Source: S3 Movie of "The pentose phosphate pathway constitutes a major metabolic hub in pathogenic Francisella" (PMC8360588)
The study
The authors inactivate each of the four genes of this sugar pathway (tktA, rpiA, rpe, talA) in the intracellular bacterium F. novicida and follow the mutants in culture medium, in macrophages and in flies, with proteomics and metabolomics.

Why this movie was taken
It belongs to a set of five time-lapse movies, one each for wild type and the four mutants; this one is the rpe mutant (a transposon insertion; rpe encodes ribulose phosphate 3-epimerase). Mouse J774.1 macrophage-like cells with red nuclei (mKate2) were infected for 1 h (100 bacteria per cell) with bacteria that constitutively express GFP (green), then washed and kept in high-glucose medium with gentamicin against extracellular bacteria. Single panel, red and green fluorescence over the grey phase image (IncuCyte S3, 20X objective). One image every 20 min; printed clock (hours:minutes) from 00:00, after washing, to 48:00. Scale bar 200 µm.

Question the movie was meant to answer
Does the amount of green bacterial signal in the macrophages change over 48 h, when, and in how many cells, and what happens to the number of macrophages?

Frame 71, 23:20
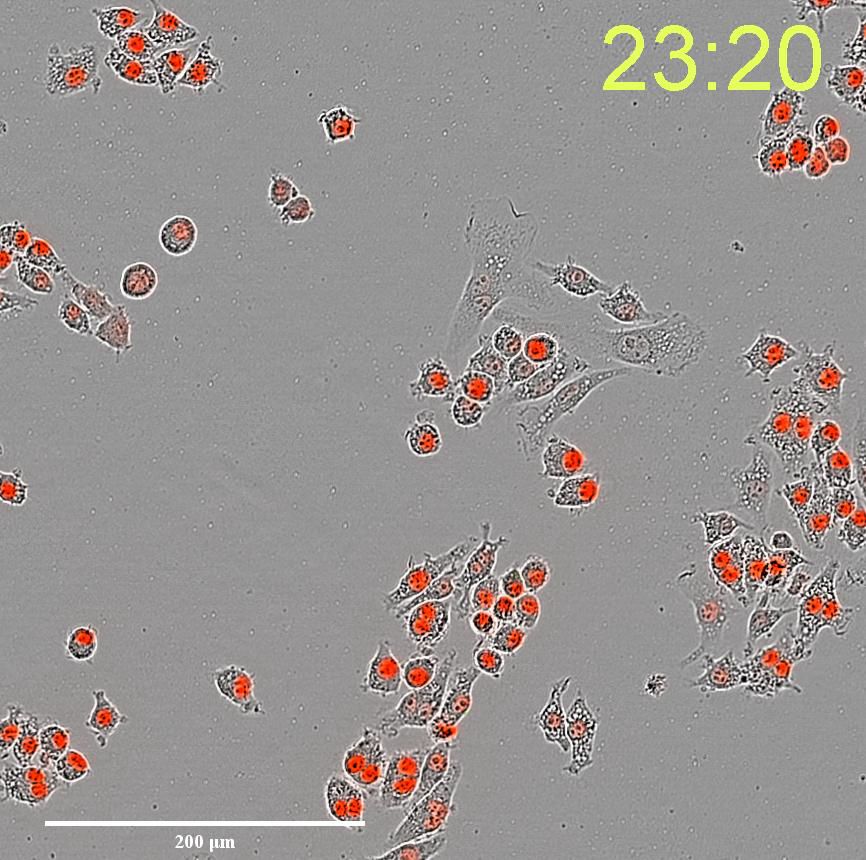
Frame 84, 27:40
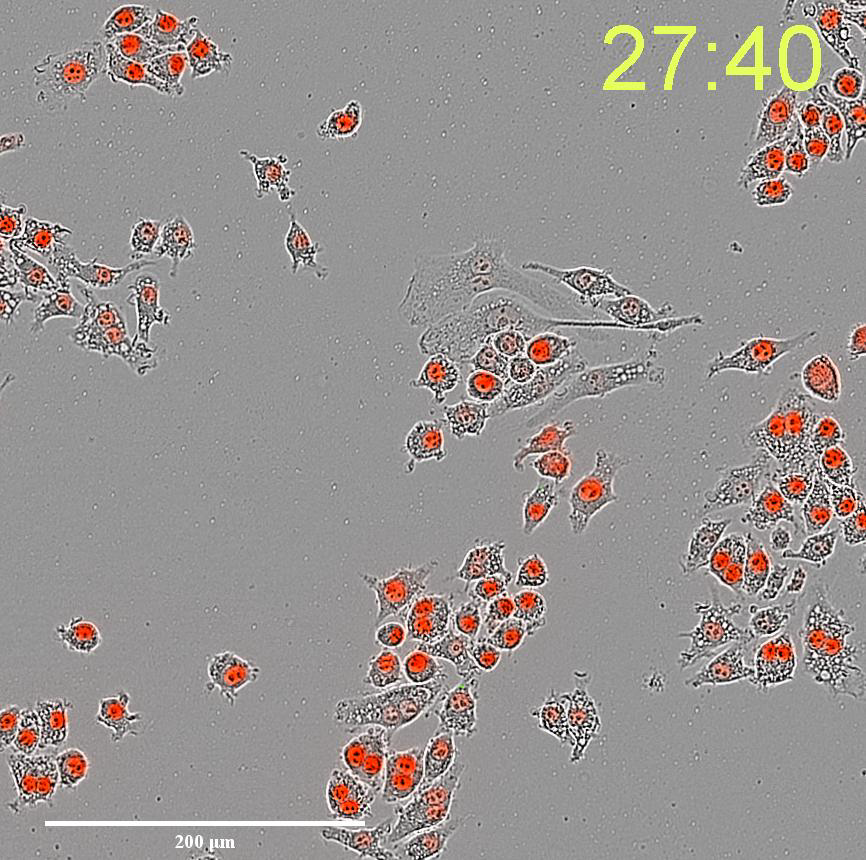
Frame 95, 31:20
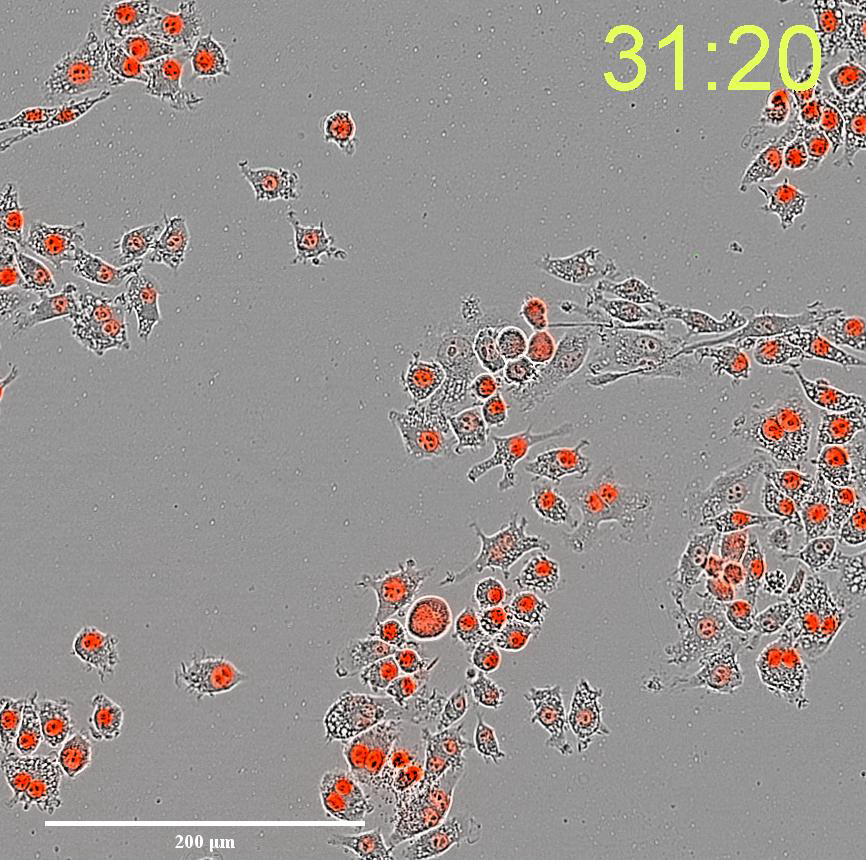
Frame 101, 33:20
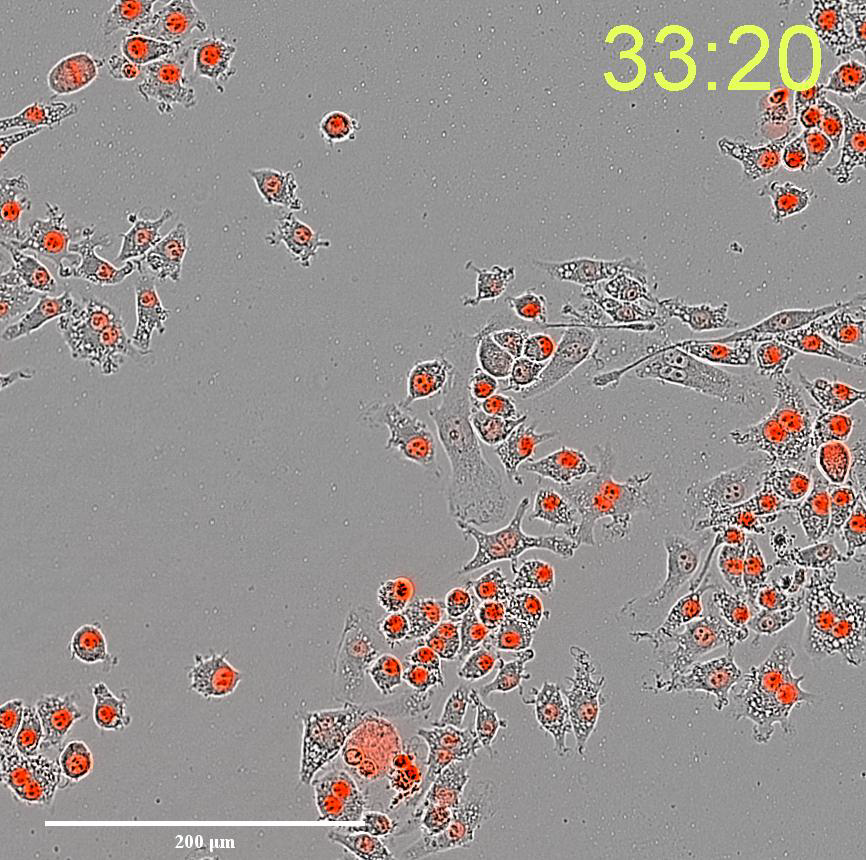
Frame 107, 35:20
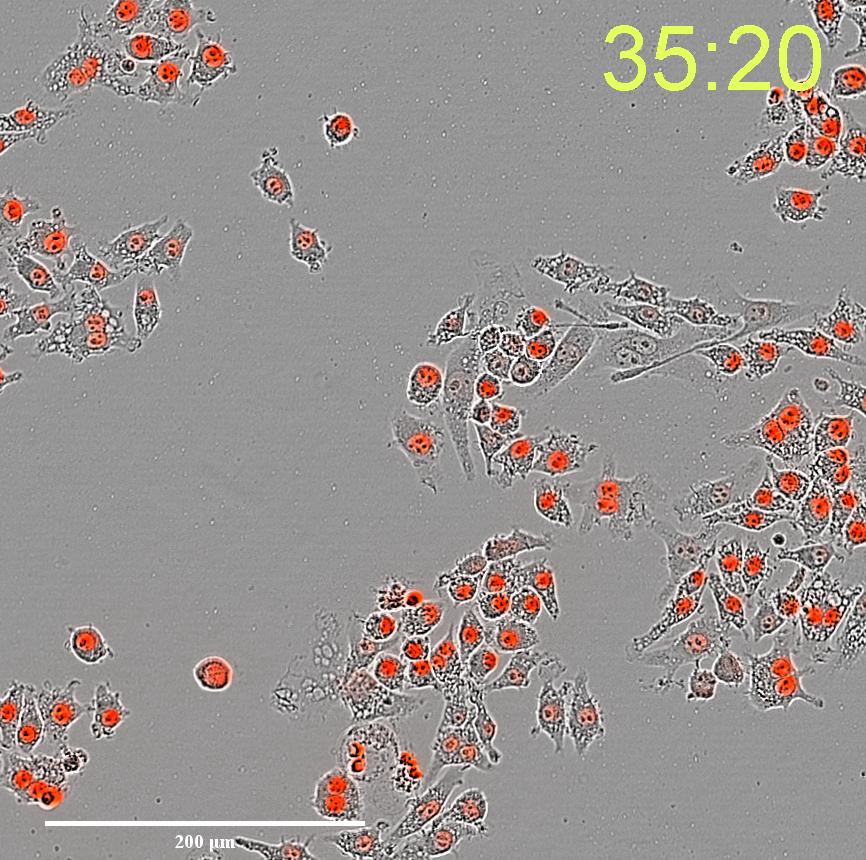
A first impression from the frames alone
After about 38 h without visible growth, the rpe mutant breaks through in one host, in a lineage that carried GFP from the start. Seen: specks in this lineage at 00:00-08:00, 09:00-20:00 and 21:40, host divisions at 08:00 and 22:20, reappearance in one daughter at 36:00, then a mass of GFP filling that host by 46:40. None of the other early or intermittent carriers did this. Inference: bacteria probably stayed viable below detection through two host divisions and then switched to growth. Reversion, a suppressor mutation, late adaptation or a host that became permissive could each explain it. Late uptake is less likely under gentamicin but not excluded. A rare all-or-none escape differs from uniformly slow growth, and an average colony count would hide it.

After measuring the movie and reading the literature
Weakened bacteria regrow late from one host cell
In this one field, after about 36 hours with almost no visible bacteria, a sugar-pathway mutant began to grow in one macrophage whose ancestors had carried green specks, and green then appeared only in cells close to it.

What counts against the finding comes first. The bacteria cannot be followed through the silent period: for about 12 hours the future host is as dark as ordinary cells (64th-70th percentile), and after the 22:20 division the visible speck is in its sister. Continuity is therefore untested, not shown. The late bacteria were not recovered and only one rpe field exists, so reversion cannot be judged.

What holds is the late start. Field green is at background until a sustained rise from 41:20. It begins as a point at one macrophage's tip at 36:00 and becomes a mass by 45-47 h. Of 35 cells tracked over 03:00-07:00, only two distinct cells were strong green carriers; this host descends, by eye, from one of them. The other lineage may also matter: one descendant seems to become the large binucleate cell beside which a small focus appears late. Whether that is spread or a second breakthrough is unresolved.

'In one host' needs amending. At 48 h, 10 of 26 nuclei within about 95 µm of the host have substantial green, against 0 of 104 farther away; the far count is also zero at four earlier times. In one event the host's green tip touches a dark cell at 40:20 and that cell is green 20 minutes later. Local spread fits best, though contact is timed once only and shared ancestry of neighbours was not tested.

Four other movies were opened. Late foci recur in ΔrpiA (two), not in ΔtktA; WT and ΔtalA grow early.

The paper already reports late regrowth of Δrpe and ΔrpiA in a limited subset of cells and plots it. Its Fig 4 shows about 27% of Δrpe macrophages infected at 24 h with few bacteria each, so unseen carriage is expected, both in this lineage and in neighbours. That makes inheritance plausible (0.5) and late acquisition a serious rival (0.35): first green lies at a contact with a neighbour whose own signal was at noise. The authors' explanation is a metabolic shift, untested here.

Contact transfer of Francisella between J774 cells is known, and dividing macrophages sort cargo unequally. What remains is a combination in one field. The useful check is cheap: in the authors' existing sixteen images, trace each late focus back and count separate founders against gains at contact.

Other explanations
1. Late acquisition from a silent neighbour (0.35). For: first green at f109 lies where the host meets an upper binucleate macrophage; Fig 4C implies many unseen carriers. Against: fixed boxes over that neighbour show only scattered values of 0-196 in f96-111, with 0 at f104-107 and f109-110, which is noise level; a silent carrier is not excluded. Free bacteria in gentamicin less likely.
2. Suppressor, reversion or wild-type contaminant as the reason for the switch (0.15-0.2; compatible with inheritance or acquisition). For: one main focus, growth not visibly slow. Against: a contaminant would be expected to grow early like WT; 2 foci in the one ΔrpiA field; rise seen in averages of 16 images (Fig 5B). Untestable from pixels.
3. Second independent breakthrough in the carrier 2 lineage for the focus beside the large binucleate cell (0.3 for that focus). For: apparent descent from the other strong carrier. Against: it appears only after the host is green and within reach of processes touching it. Unresolved.
4. Independent breakthroughs rather than local spread for the other neighbours (0.1). Against: 0 of about 100 far cells at each of 5 times, one gain timed to contact; related neighbours could share lineage, which was not tested.
5. Display, focus or autofluorescence artefact (<0.03): local, moves with cells, grows; ΔtktA stays at 0-27 px in sampled frames.

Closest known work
Nearest: PMC8360588 (source, opened): late regrowth in a limited subset of cells is already stated and plotted. PMC4786427 (Steele 2016, opened passages): F. tularensis passes between J774 macrophages on contact, in live imaging, and in gentamicin by flow cytometry; same as the spread here, but ordinary growing bacteria. PMC2535564 (opened passages): dividing J774.16 cells pass Cryptococcus or beads to one or both daughters; no silent phase and regrowth. Not opened, abstract opening only: PMC6499538 (compartment after Francisella transfer), PMC8115778 (dormant Salmonella in epithelial cells). Left as new: the link in one field between an early-carrier lineage, a silent interval, unlike sisters, and local seeding.

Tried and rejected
A check failed on an import. A check sister and mother tracks used wrong coordinates from downscaled sheets; redone in a check and discarded. A speck at f55-85 near (440-480, 680-733) as source of the lower focus: different cell, loses its speck, and the focus appears at host contact. Sister as source of the focus beside the binucleate cell: tracked sister stays dark, so dropped. A 5% coincidence estimate for lineage was dropped as uncounted. The recipient track jumps at f136 and is used only to f135. Distances within 150 px include cells not shown to touch the host, so 'touching neighbours' was narrowed to 'nearby', with one timed contact.

